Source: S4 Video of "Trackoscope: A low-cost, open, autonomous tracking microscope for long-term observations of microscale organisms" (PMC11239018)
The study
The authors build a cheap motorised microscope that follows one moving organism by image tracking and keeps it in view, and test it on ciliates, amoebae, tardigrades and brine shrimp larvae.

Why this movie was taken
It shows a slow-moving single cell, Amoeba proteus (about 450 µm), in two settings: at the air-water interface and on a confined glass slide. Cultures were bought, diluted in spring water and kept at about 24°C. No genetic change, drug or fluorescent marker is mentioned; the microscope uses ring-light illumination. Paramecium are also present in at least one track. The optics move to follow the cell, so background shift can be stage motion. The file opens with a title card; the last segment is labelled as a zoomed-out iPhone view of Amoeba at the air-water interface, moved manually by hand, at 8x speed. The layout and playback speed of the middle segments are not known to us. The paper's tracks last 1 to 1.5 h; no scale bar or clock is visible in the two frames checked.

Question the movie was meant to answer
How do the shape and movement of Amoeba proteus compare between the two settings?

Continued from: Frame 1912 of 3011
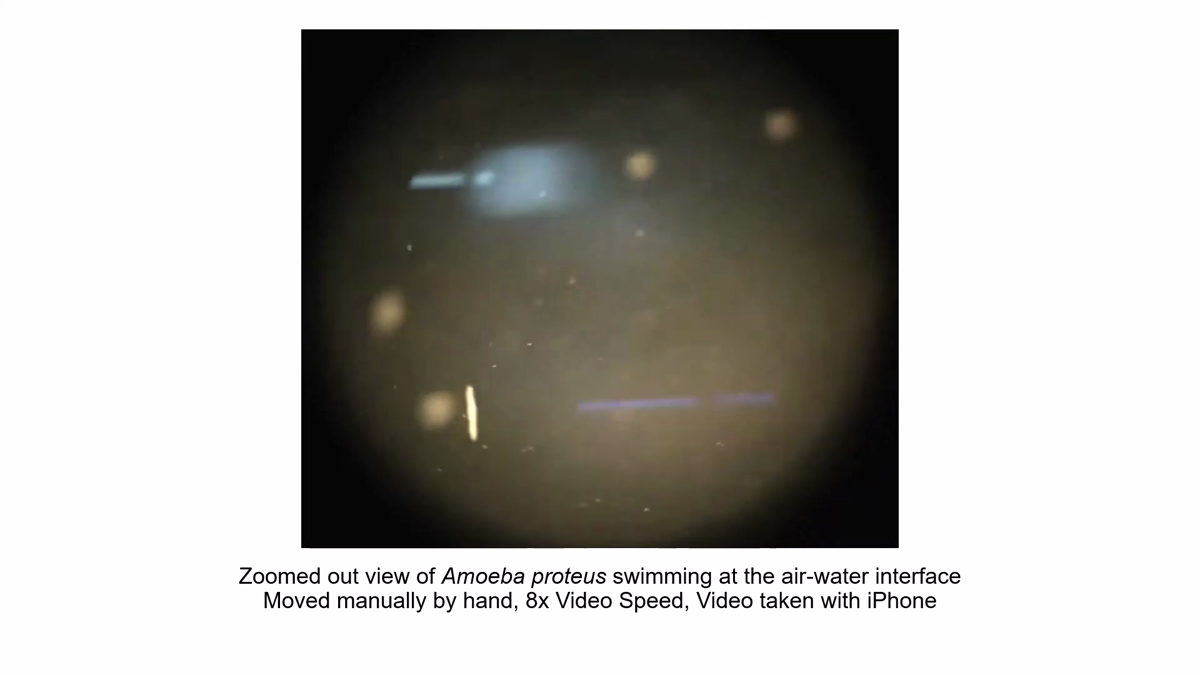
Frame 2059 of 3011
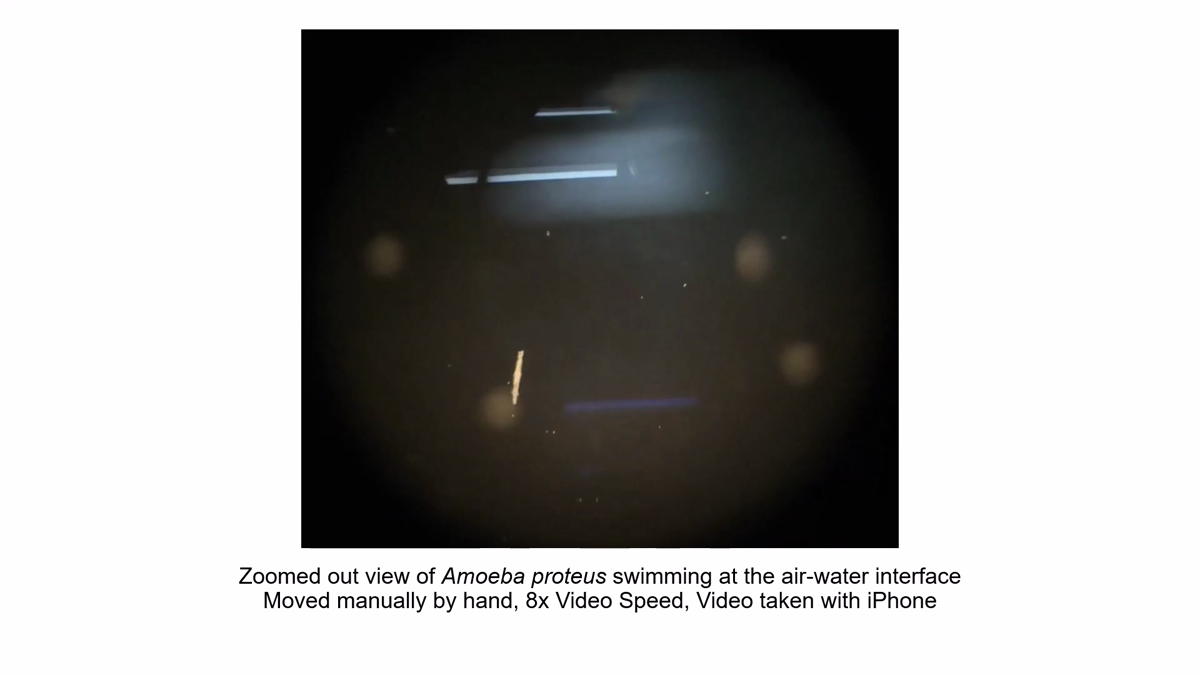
The amoeba is still being carried by its surroundings, and now the carrying motion reverses. It first moves about three and a half body lengths in about 18 s (8x, assumed 30 frames per second), mostly sideways to its long axis, while the dish marks stay put. After the hand repositions the view and the sideways drift resumes, the cell moves back by nearly a body length past stationary marks before the swing turns again, and nearby particles follow each step. A surface current, or water rocking after the dish is moved, explains this better than a reversed crawl, which should act along the body.

The cell's small offsets from some particles are also largely sideways, so uneven flow is likelier than propulsion. Its gradual turn of about 15–20° fits the same shear.

It keeps its length and extends no visible pseudopod, so its gelled ectoplasm probably tolerates the flow without losing the single axis. Internal streaming remains unresolved.

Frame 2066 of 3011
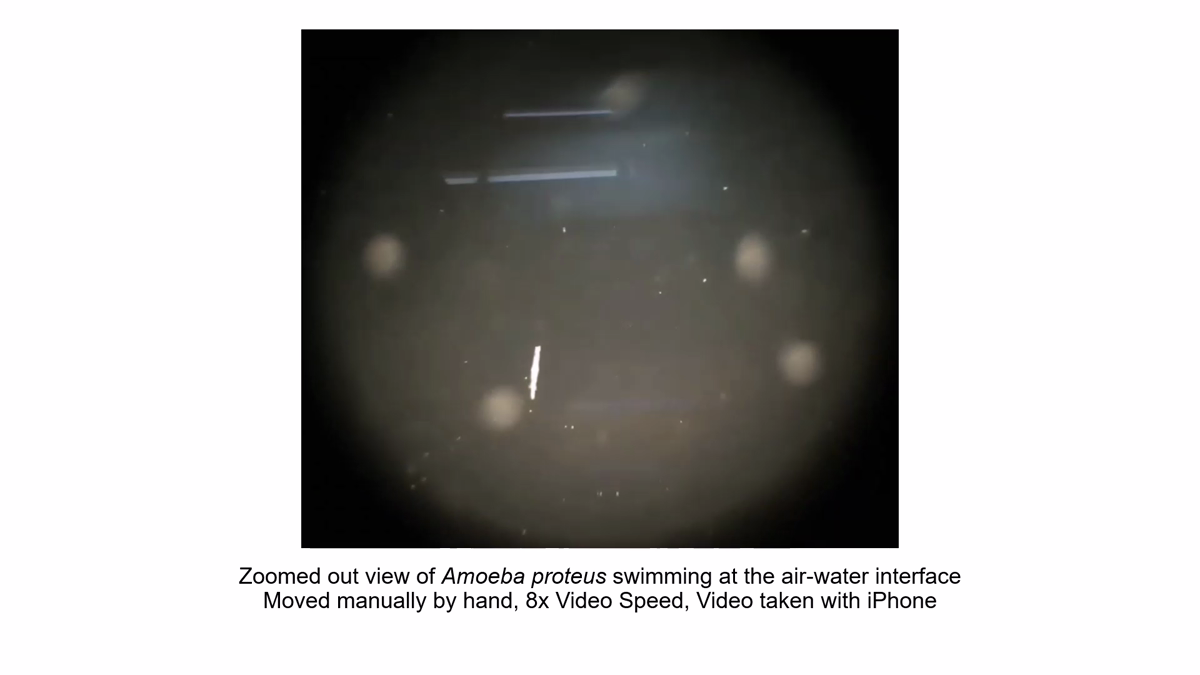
The amoeba stays a rigid, single-axis rod and makes no measurable progress of its own over about 2 s of real time (8x, assumed 30 frames per second). It shifts by roughly a third of a body length, but particles across the whole field shift almost equally and in the same direction. Even tiny specks beside its tapered end keep their distance, and a crawl of a few µm/s would be too small to detect here. Its length is unchanged, so the gelled ectoplasm is probably intact; the brighter, whiter body reflects a change in lighting or exposure, not in the cytoplasm.

The dish marks stay where they were, so the dish was not being pushed. The water or surface film itself moved over the dish as one sheet, with no sign of shear over this short time, and took the cell with it.

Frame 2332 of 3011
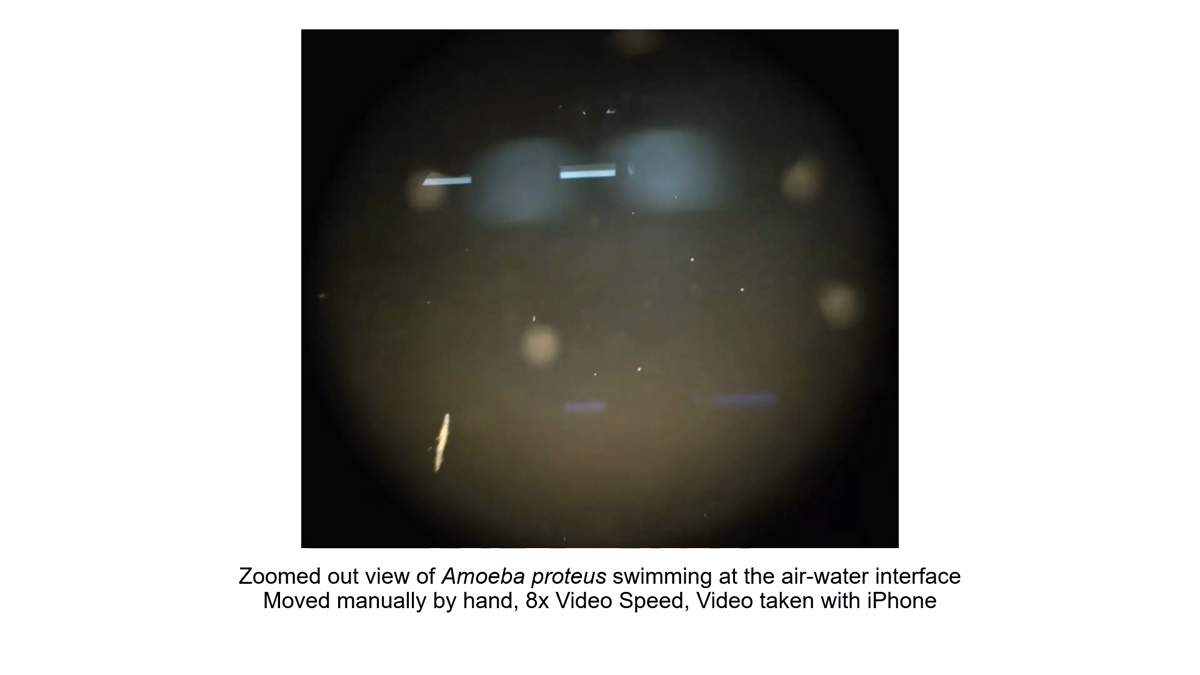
The amoeba ends its unbranched phase by opening a side outlet, while the water still carries it. Roughly 30 s into this 71 s interval (8x, assumed 30 frames per second), a short pseudopod grows from the flank near its lower end, reaching perhaps 50–60 µm. Its base then travels up the body, from less than a fifth of the length above the lower end to just past the middle, and the pseudopod shrinks toward a nub. For a 450 µm cell that is about 190 µm at 4–5 µm/s. If the branch is fixed in the gelled wall, the lower end is building tube and the upper end is consuming it, so the lower end is probably the front.

A separate speck stays beside the cell throughout, and neither end of the cell moves more than about a tenth of a body length past it. The wall seems to run backward while both ends stay put, as if the cell were treadmilling without grip. In crawling and swimming Dictyostelium, lateral projections also move rearward as the cell advances (PMC3770602); here little advance is detectable.

The cell swings sideways and back over stationary dish marks, and nearby particles follow each swing. Some farther particles separate from the cell by up to half a body length, which uneven flow explains. The cell also rocks by 10–15° in both directions and changes little in length.

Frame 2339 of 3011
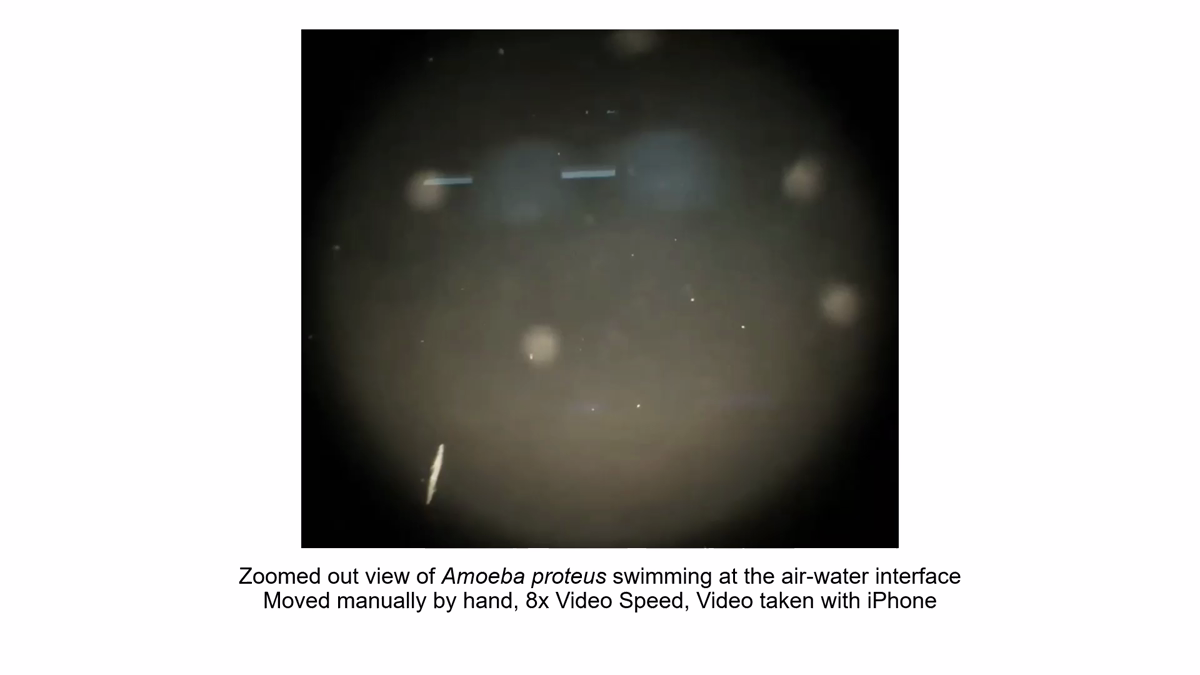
The amoeba is carried passively, this time roughly along its own axis, so motion in line with the body is not by itself a sign of crawling. It moves about half a body length toward its lower, narrower end in roughly 2 s (8x, assumed 30 frames per second). For a cell of about 450 µm that is around 100 µm/s, far beyond amoeboid crawling. The particles move with the cell while the dish marks stay put, so a surge of the surface water is likelier than a push on the dish.

The cell lags the particles by about a tenth of a body length, but the particles themselves do not all move equally. Uneven surface flow could explain the lag without a reversed crawl.

Its length and angle barely change, consistent with a stable ectoplasmic tube. The side pseudopod persists only as a nub on the upper half of the flank, distinct from the speck that still travels beside the cell. It has all but lost the competition for endoplasm.

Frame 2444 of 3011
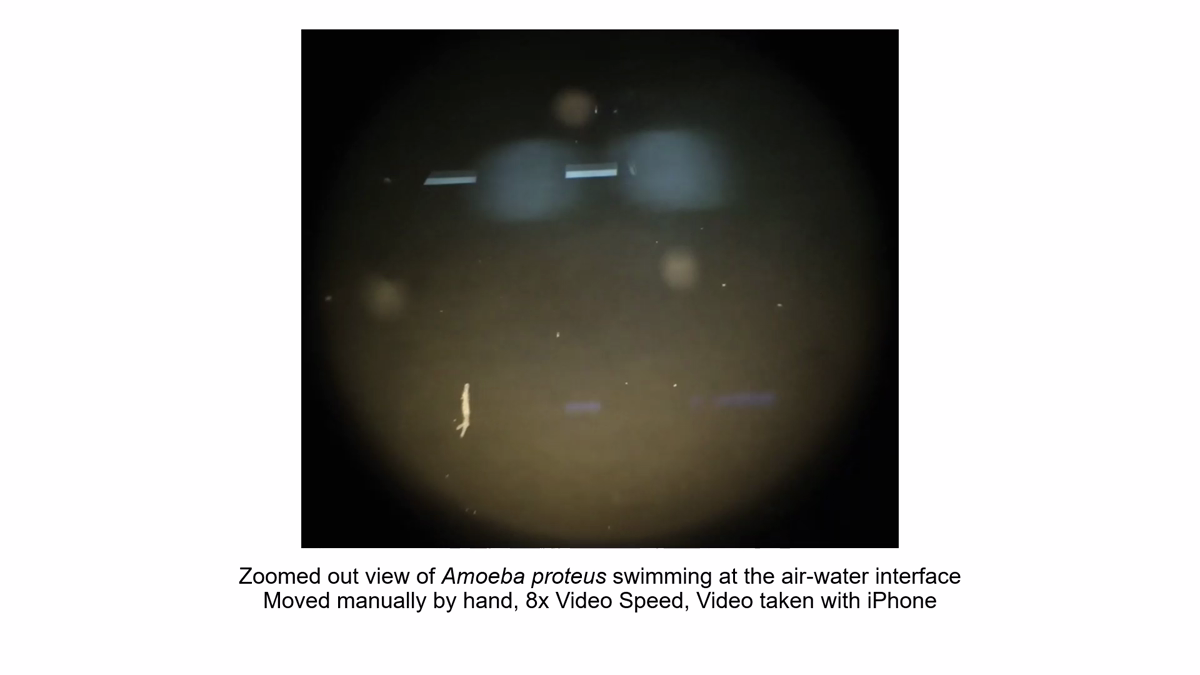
The amoeba now opens a second outlet at its front: the lower end splits into two short prongs, so its endoplasm probably has two exits there where it had one. That end first kinks, then bears a small spur, and within about 14 s (8x, assumed 30 frames per second) is a clear fork. If the cell is about 450 µm long, the prongs reach roughly 75–95 µm, implying several µm/s, fast but plausible for pseudopods. Probably the cortex weakened beside the existing tip and the stream divided. The cell turns by only about 7°, so rolling an existing branch into view is unlikely.

The remnant of the earlier side pseudopod meanwhile creeps farther up, to within about a third of the body length of the unforked end. This again marks the forking end as the one being built and the other as the one being consumed.

A hand repositioning early in the interval moves dish marks and cell together. Afterwards the cell shifts up to about half a body length relative to some particles, toward its unforked end, yet the speck beside it keeps pace. Uneven flow therefore explains this better than propulsion. Repolarisation at the interface clearly does not require the cell to stop drifting.

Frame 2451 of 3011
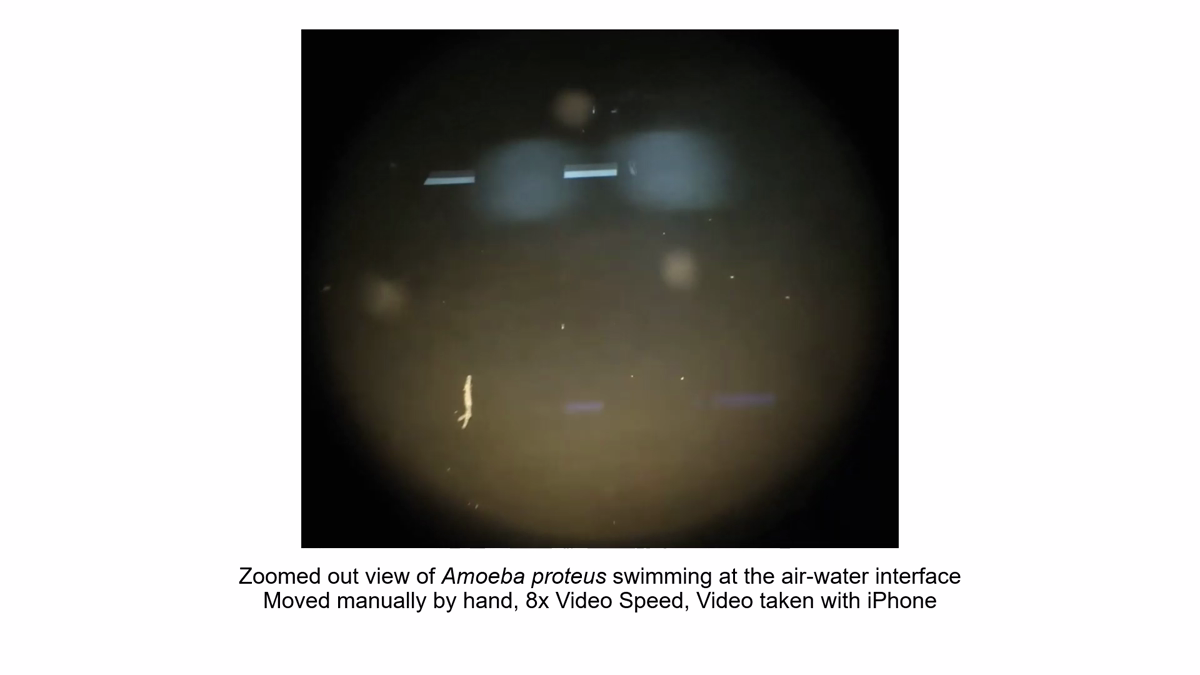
The amoeba is displaced by a surge of water, not by its own motor, and its two-pronged end persists. Over about 2 s (8x, assumed 30 frames per second), cell and particles shift together by about a sixth of a body length toward the unforked end. The dish marks do not move, so this was not a push on the dish. A crawl of a few µm/s could still be hidden in so short an interval.

The particles also spread slightly apart, while the cell keeps pace with its nearest neighbours. The spacing of the dish marks does not change, so a change in viewing distance does not explain this; uneven flow at the surface is likelier.

Both prongs keep their length and angle over so short a time, so neither outlet has visibly won the endoplasm. The fork surviving the displacement suggests its walls are already gelled. A tiny dot beside it travels along, probably a separate speck.

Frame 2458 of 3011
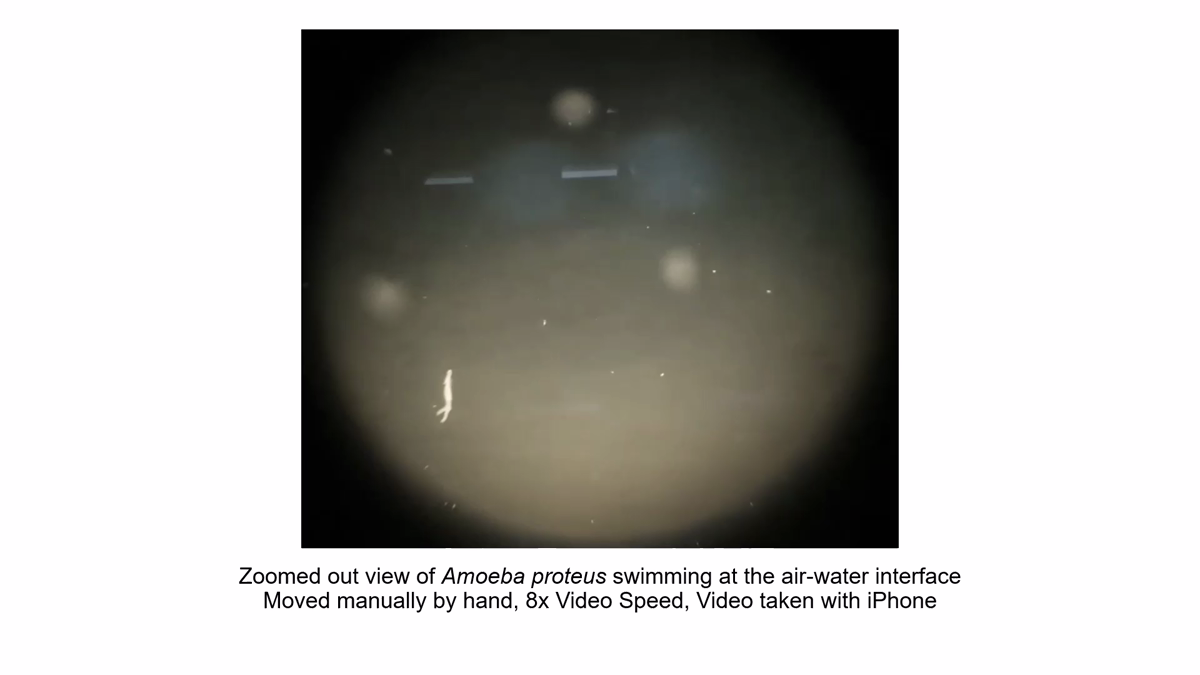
The amoeba is again carried without visible progress of its own, and its forked end survives unchanged. Over about 2 s (8x, assumed 30 frames per second), it shifts by roughly a third to two fifths of a body length, mostly sideways, followed by a smaller slide along its axis toward the unforked end. Particles across the field copy both steps almost exactly while the dish marks stay put, so moving surface water is the likeliest cause, and a crawl of a few µm/s would be undetectable here.

Both prongs keep about the same length and spread, so neither has visibly captured the endoplasm. The cell's whiter look follows the lighting or exposure change.

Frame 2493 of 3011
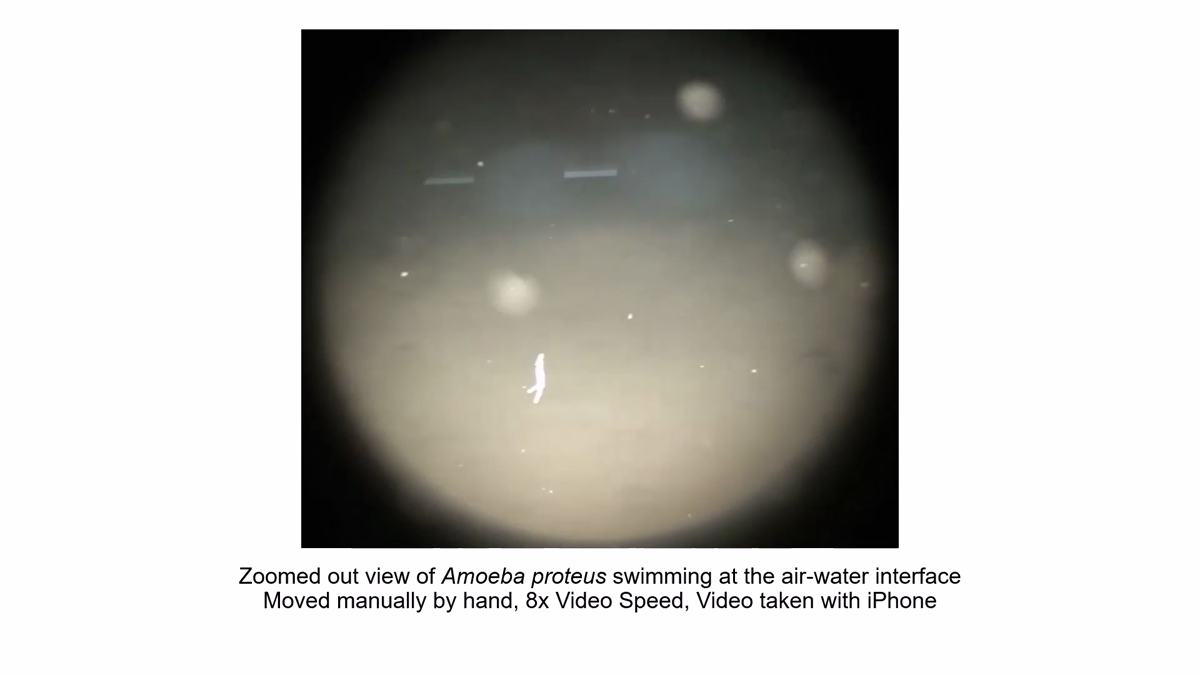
The amoeba's forked end survives a strong push and keeps growing through it. Over about 9 s (8x, assumed 30 frames per second), the cell is carried sideways by roughly three and a half body lengths, then back by nearly two, and nearby particles make the same swing. Meanwhile both prongs lengthen a little, by perhaps 30–50 µm, and the unforked trunk shortens, so endoplasm is probably leaving the trunk through both outlets. Neither prong has clearly captured the stream. The cell's brief thickening is motion blur and overexposure, which also blurs these lengths.

The round marks swing together with unchanged spacing while the lamp reflections stay fixed, as expected if they belong to the dish and the hand moved it. Cell and particles lag these marks, then drift the other way by about a fifth of a body length once the marks stop, which fits water rocking after a push, though a depth difference could explain some lag.

The cell gains on some particles, toward its unforked end, but the speck beside its fork keeps pace, so crawling remains undetected.

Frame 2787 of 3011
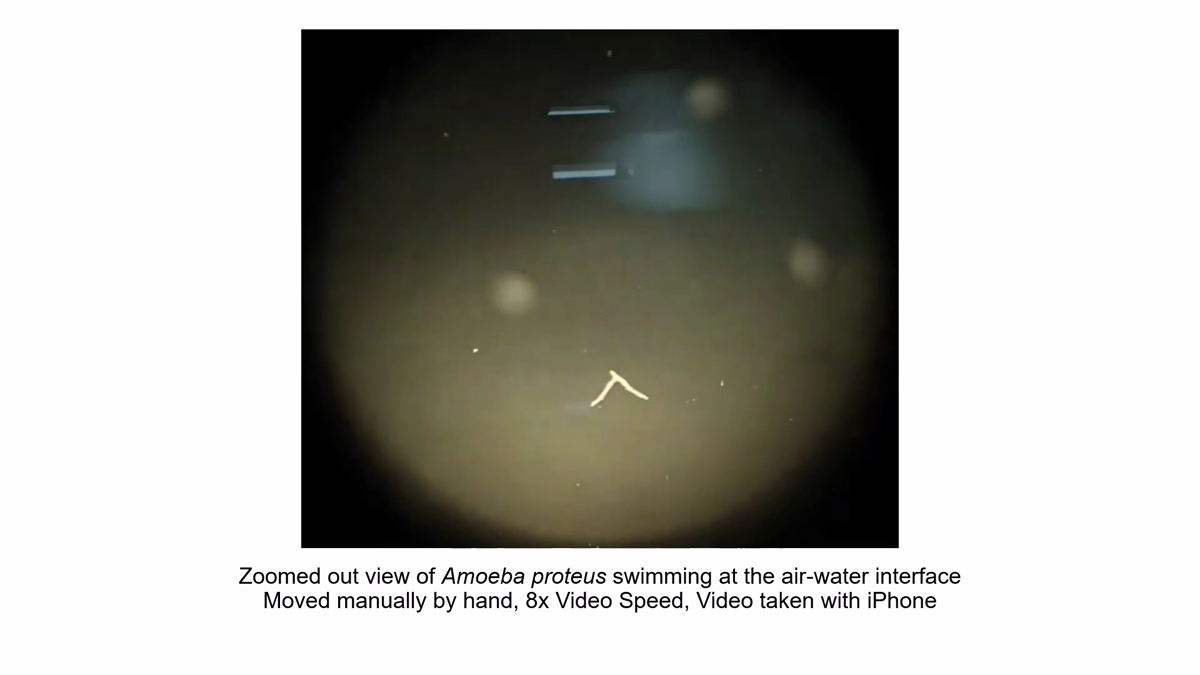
The amoeba is pouring itself out of its old body into two new ones: both prongs lengthen while the unforked trunk shrinks to a small stub at the apex of a wide V. Over about 78 s (8x, assumed 30 frames per second, a starting length of 450 µm), the trunk loses roughly 200 µm and each prong gains a similar length, while the two become more slender and nearly equal. That is about 2–3 µm/s, a normal rate for an advancing front; streaming inside is usually faster, about 20 µm/s in other work (PMC12873120). Probably the trunk wall contracts and liquefies as a uroid, feeding endoplasm to both outlets; tilting could explain some of the trunk's shortening. The forked end is now strongly supported as the front.

The prongs also spread from about 50° to about 100°, so the fork's base is not rigid, and dividing the stream sacrifices a single direction. Relative to a speck that stays close beside the cell, the trunk's free end hardly moves; the fork's base instead travels back about half a body length to meet it. So the wall shifts rearward but the cell does not advance past the nearby water, as with the earlier side pseudopod. Remodelling works without traction; travel still does not follow.

